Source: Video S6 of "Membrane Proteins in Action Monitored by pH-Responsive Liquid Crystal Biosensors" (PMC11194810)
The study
The authors place purple membrane patches, 2D crystals of the light-driven proton pump bacteriorhodopsin in native lipids, on a pH-responsive liquid crystal film, and test whether the film can report the protein's function. No living cells are filmed.

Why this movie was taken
It belongs to a series varying light intensity and membrane concentration on a simplified sensor, UV-treated 5CB liquid crystal in a copper TEM grid on silane-coated glass. Here the buffer is pH 6.3 (10x diluted PBS, 150 mM KCl), with 25 µg/mL purple membranes and full-power lamp light (about 2 mW/cm2). It follows a run on the sensor at 5 µg/mL under the same light; more membranes were then added. Single view, transmission polarizing microscopy with crossed polarizers, no fluorescent marker. Colour and brightness reflect liquid crystal alignment and film thickness: without membranes this sensor is bright and colourful at low pH and dark at high pH, switching between pH 7 and 7.7. Three frames per minute; scale bar 25 µm.

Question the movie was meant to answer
Does the film's appearance change during illumination at this higher membrane concentration, and if so where and how over time?

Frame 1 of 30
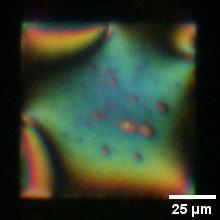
Bacteriorhodopsin in the purple membrane patches should be cycling under the lamp, though this first frame cannot show that it pumps. Each protein holds a retinal that isomerises when it absorbs light. This drives a photocycle of milliseconds that releases a proton on the extracellular face and takes one up on the cytoplasmic face. The patches are open sheets, so a lasting pH difference would probably require one face to be partly sealed against the liquid crystal; otherwise buffer and diffusion erase it. The face lying toward the film would decide whether the film is acidified or made alkaline.

The film reports pH through its interface: UV treatment probably creates acidic groups that, when deprotonated, turn 5CB upright and dark. At pH 6.3 the film starts below its switching range, and it is bright across most of the grid square, as expected for tilted or planar molecules. The dark bands toward the edges and corners are probably where alignment follows a polarizer axis, so they need not mark high pH. Several spots a few micrometres wide interrupt the central alignment. They may be clustered membranes, since single patches are usually smaller, but local film defects are possible. The test is whether more membrane lets light shift this pattern.

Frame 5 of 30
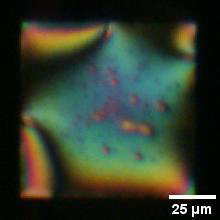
The interface is reorganising most strongly around the central spots, and 5CB there is probably tilting more upright. Over about 80 seconds, the interference tint between neighbouring spots shifts step by step until a diffuse patch joins some of them, while spots nearby become more distinct. The order of the tints identifies this as a fall in retardation, by a rough estimate about 80 nm in the patch, the direction expected if interfacial acids lose protons. Local thinning would look similar. The surrounding film and the film toward the upper edge shift the same way by roughly 10 to 30 nm, so the response is strongest at the sites but not confined to them.

If pumping is the cause, patches at the film would be moving protons away from it, making a thin layer more alkaline than the pH 6.3 buffer. The bands along the grid move least, which argues against a lamp or bulk pH effect acting equally everywhere. Newly settling membranes could also reorient 5CB through their lipids without pumping, as phospholipid does on comparable 5CB films (PMC13143827), and this interval cannot separate the two.

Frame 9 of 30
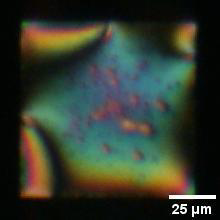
The liquid crystal keeps reorienting most at fixed sites, and the strongly responding area spreads by strengthening and joining these sites rather than by a front crossing the film. Over about 80 seconds the diffuse central patch deepens in tint, losing roughly another 80 nm of retardation, and links more firmly to its neighbour and toward the bright pair. The isolated spot nearest the lower edge enlarges, while small spots become clearer on the left flank of the centre and, late and faintly, near the lower edge. The film between sites and toward the upper edge also continues to shift, by up to about 30 nm.

The sites hold position, so whatever drives them is probably anchored at the interface, as adsorbed membrane clusters would be. Free protons cross a few micrometres in milliseconds, so patches this sharp would need continuous pumping into a confined layer, or direct contact between membrane and 5CB. Spots emerging at new places fit membranes still settling, but also attached ones whose effect has only now become visible. The edge bands shift only slightly and no site turns dark, so any tilt toward upright is partial and strongest near the sites.

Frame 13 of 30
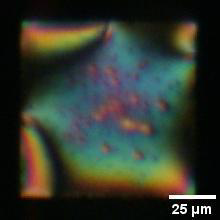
The 5CB keeps losing retardation around the same anchored sites, probably by tilting further toward upright, but the sites are at different stages. The central patch has moved further along its tint sequence, and its lower arm is now as advanced as the older spots. The left flank now falls fastest, by roughly 60 nm in 80 seconds: scattered specks strengthen into a mottled cluster reaching toward the centre, still at an early stage. The upper spots also become more distinct. The change is gradual, with no abrupt switch.

The film between central sites and toward the upper edge shifts in the same direction, up to about as much as the central patch in this interval. This could be pH spreading through a thin interfacial layer, but 5CB is elastic, so molecules reoriented under one membrane cluster also tilt their neighbours over roughly the film's thickness. Joining patches therefore need not mean that membranes or protons fill the gaps.

Staggered sites fit differences in membrane amount, facing direction or arrival time. The upper-left and lower edge bands now also shift measurably, by about 10 nm, so a weak film-wide contribution cannot be ruled out. With no dark-state comparison, pumping remains possible but unproven.

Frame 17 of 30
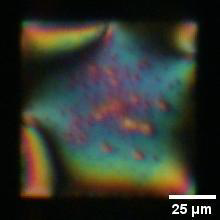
The 5CB keeps reorienting, but the response is becoming uneven: younger areas are catching up while the oldest sites slow down. The left-flank cluster deepens most, by roughly 75 nm, and extends toward the central patch's lower arm. The film between the central patch and the upper spots, and from there toward the upper edge, follows at an earlier stage. The central patch moves only a little further, and the bright pair keeps nearly the same tint. The two isolated spots near the lower edge, by contrast, become more distinct.

Such a slowing would fit local pumping balanced by proton return through the buffer and around the open membrane edges, since dilute phosphate still supplies protons at pH 6.3. It would equally fit sites already covered by membrane, where lipid contact has tilted the 5CB as far as its elasticity allows. Either way, the sites remain short of dark, upright alignment. The slow filling of gaps suggests continued membrane arrival or elastic coupling between close sites. The upper-left and lower edge bands drift weakly in the same direction, so a small wider effect may be added to the local one.

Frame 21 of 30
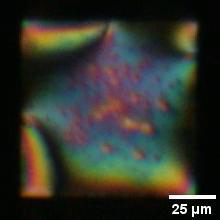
The 5CB is now reorienting more broadly across the film as well as at the anchored sites. The central patch advances slightly, approaching the tint of the nearly unchanged bright pair, and becomes more firmly linked to the upper spots. The left-flank cluster deepens strongly, while the isolated lower spots change little. This catching up hints at a shared limit, either pumping balanced by proton return or 5CB tilted as far as membrane contact allows.

The film around the upper spots and toward the upper edge shifts in the same direction, even where few distinct spots are visible, and now loses retardation much faster than the central patch, roughly 50 nm in 80 seconds. That weakens a purely site-by-site picture. Unresolved patches, interfacial pH spread or elastic coupling could explain it; such films are typically around 20 µm thick, so coupling could reach that far. The upper-left and lower edge bands lose about 10 nm, while the left edge band hardly changes. This gradient argues against a change acting equally everywhere, but thinning that leaves the film pinned at the grid would also give it. No site has gone dark, so reorientation remains partial.

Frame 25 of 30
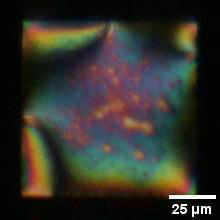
The 5CB response has shifted away from its starting sites: the central patch has nearly stopped changing, while the film around it keeps losing retardation. Over these 80 seconds the patch moves only a few nanometres, but the film toward the upper edge and the film on the far side of the upper spots each lose roughly 45 nm, and the left-flank cluster about 20 nm. The film as a whole is therefore not at steady state. The sudden crispness in the latest frame is a focus change, since the grid edges sharpen too, so it is not a burst of pumping.

The sharper view shows that the central patch contains a chain of discrete spots, with the upper region similarly dotted. Part of the smooth merging described earlier was therefore probably blur. The film between spots still keeps an intermediate tint, so some coupling or unresolved membrane remains likely.

Fine specks are clearer in the lower film and upper edge band, where the tint has shifted far less than in the centre. If these are membranes, small patches may be too few, or wrongly oriented, to move the 5CB as strongly; debris is possible. The slowing at the oldest sites suits balanced proton flux or saturated lipid contact equally well, and no site is dark.

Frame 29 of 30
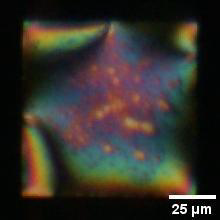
The 5CB is still reorienting, now mainly away from the oldest sites. With focus similar throughout, the film toward the upper edge loses roughly 55 nm of retardation in 80 seconds, as fast as at any time so far, and the film left of the centre and beside the upper spots follows. The central chain and left-flank cluster advance a little. The bright pair keeps its tint, and the isolated lower spots spread slightly.

This continued change in less advanced areas fits membranes still settling, or sites with fewer active patches nearing a balance between pumping and proton return more gradually. Elastic coupling probably helps carry the tilt between close spots.

After about nine minutes, retardation has fallen by roughly a third in the central and upper film, but by only 6 to 8% in the lower and upper-left edge bands and about 2% in the left band. Uniform warming should lower birefringence by a similar fraction everywhere, so it could explain only the smallest of these changes. No site is dark, so the bulk has probably not crossed the sensor's pH 7 to 7.7 switching range. Turning the light off, or using inactive membranes, would be needed to separate pumping from lipid contact.

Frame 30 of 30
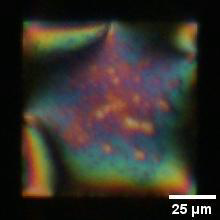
The 5CB shows no resolvable further step in these last 20 seconds, because one frame's change is about as large as frame-to-frame variation. The central chain and the gaps toward the upper spots look slightly more even, which fits the continuing slow drift rather than a halt. The sites hold position and nothing is dark, so the film ends with a partial response: strongest at and between the fixed sites, weak along the grid.

At about 2 mW/cm2, photon supply probably limits each bacteriorhodopsin to roughly one proton per second or less, although a single photocycle takes only milliseconds. By rough estimate, phosphate diffusion would erase such a flux around open patches, so pumping would matter only in a nearly sealed, nanometre-thin layer. That layer should shift within seconds. The minutes-long development seen here therefore suggests that something slower sets the pace, such as membranes continuing to settle, slow interfacial reorganisation, or gradual spread of the affected area. Pumping remains possible, but this movie, which includes no dark comparison, does not show it.

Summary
Bacteriorhodopsin uses light to move protons across purple membrane. The UV-treated 5CB film reports interfacial pH through molecular tilt: deprotonation should turn molecules upright and lower retardation. The membranes are open patches, so a lasting pH difference would need a nearly sealed layer against the film.

At the start, the film was bright, as expected at pH 6.3. Its larger spots matched sites already present at the end of the 5 µg/mL run, so they are probably attached membrane clusters. By 2 min 40 s, retardation had fallen sharply along a central patch, less in the film around it, and new spots appeared. By 5 min 20 s, the left-flank cluster and upper spots had joined in. By 8 min the oldest sites had nearly stopped, while the film toward the upper edge kept shifting, and sharper focus resolved discrete spots. Slow change continued to 9 min 40 s, with no site dark.

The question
Yes, the film's appearance changes during illumination. The movie shows this clearly but answers the functional question only partly. By rough estimate from the tints, retardation falls by about a third in the central and upper film, 6 to 8% in the lower and upper-left edge bands, and about 2% in the left band. It begins at fixed sites, which multiply, strengthen and link (frames 1, 9 and 17), then spreads between and beyond them (frames 25 and 30).

Companion movies of the same grid square show the same trend before membranes were added again. The upper film lost roughly 1 nm per minute at 5 µg/mL in dim light, 3 in full light, and about 26 here. Rate therefore rises with light and then with membrane amount, although elapsed time rises too. The direction fits local alkalinisation, but also lipid contact, since phospholipid turns comparable 5CB films upright (PMC13143827). With no dark period, pumping is not demonstrated.

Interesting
First, sites stay within about 2 µm while specks accumulate around them. Membranes may land preferentially beside attached patches, or attached ones may become visible later. I am confident of the positions, not the cause. Labelled membranes imaged in darkness and then in light would separate arrival from light response.

Second, the unequal fall limits uniform effects: lamp warming should change birefringence by a similar fraction everywhere, so it could account for only about 2%. Thinning pinned at the grid remains possible. Thickness maps and membrane-free films under the same lamp would test it.

Third, in companion films that start dark, spots brighten under light instead. Membrane sites therefore do not always push 5CB toward upright; patch orientation, acidification or a membrane-imposed tilt could explain this, and I am guessing which. AFM of patch orientation and inactive bacteriorhodopsin would help. Stronger phosphate buffering at the same pH and ionic strength should shrink a proton-driven response but leave one from lipid contact largely intact.

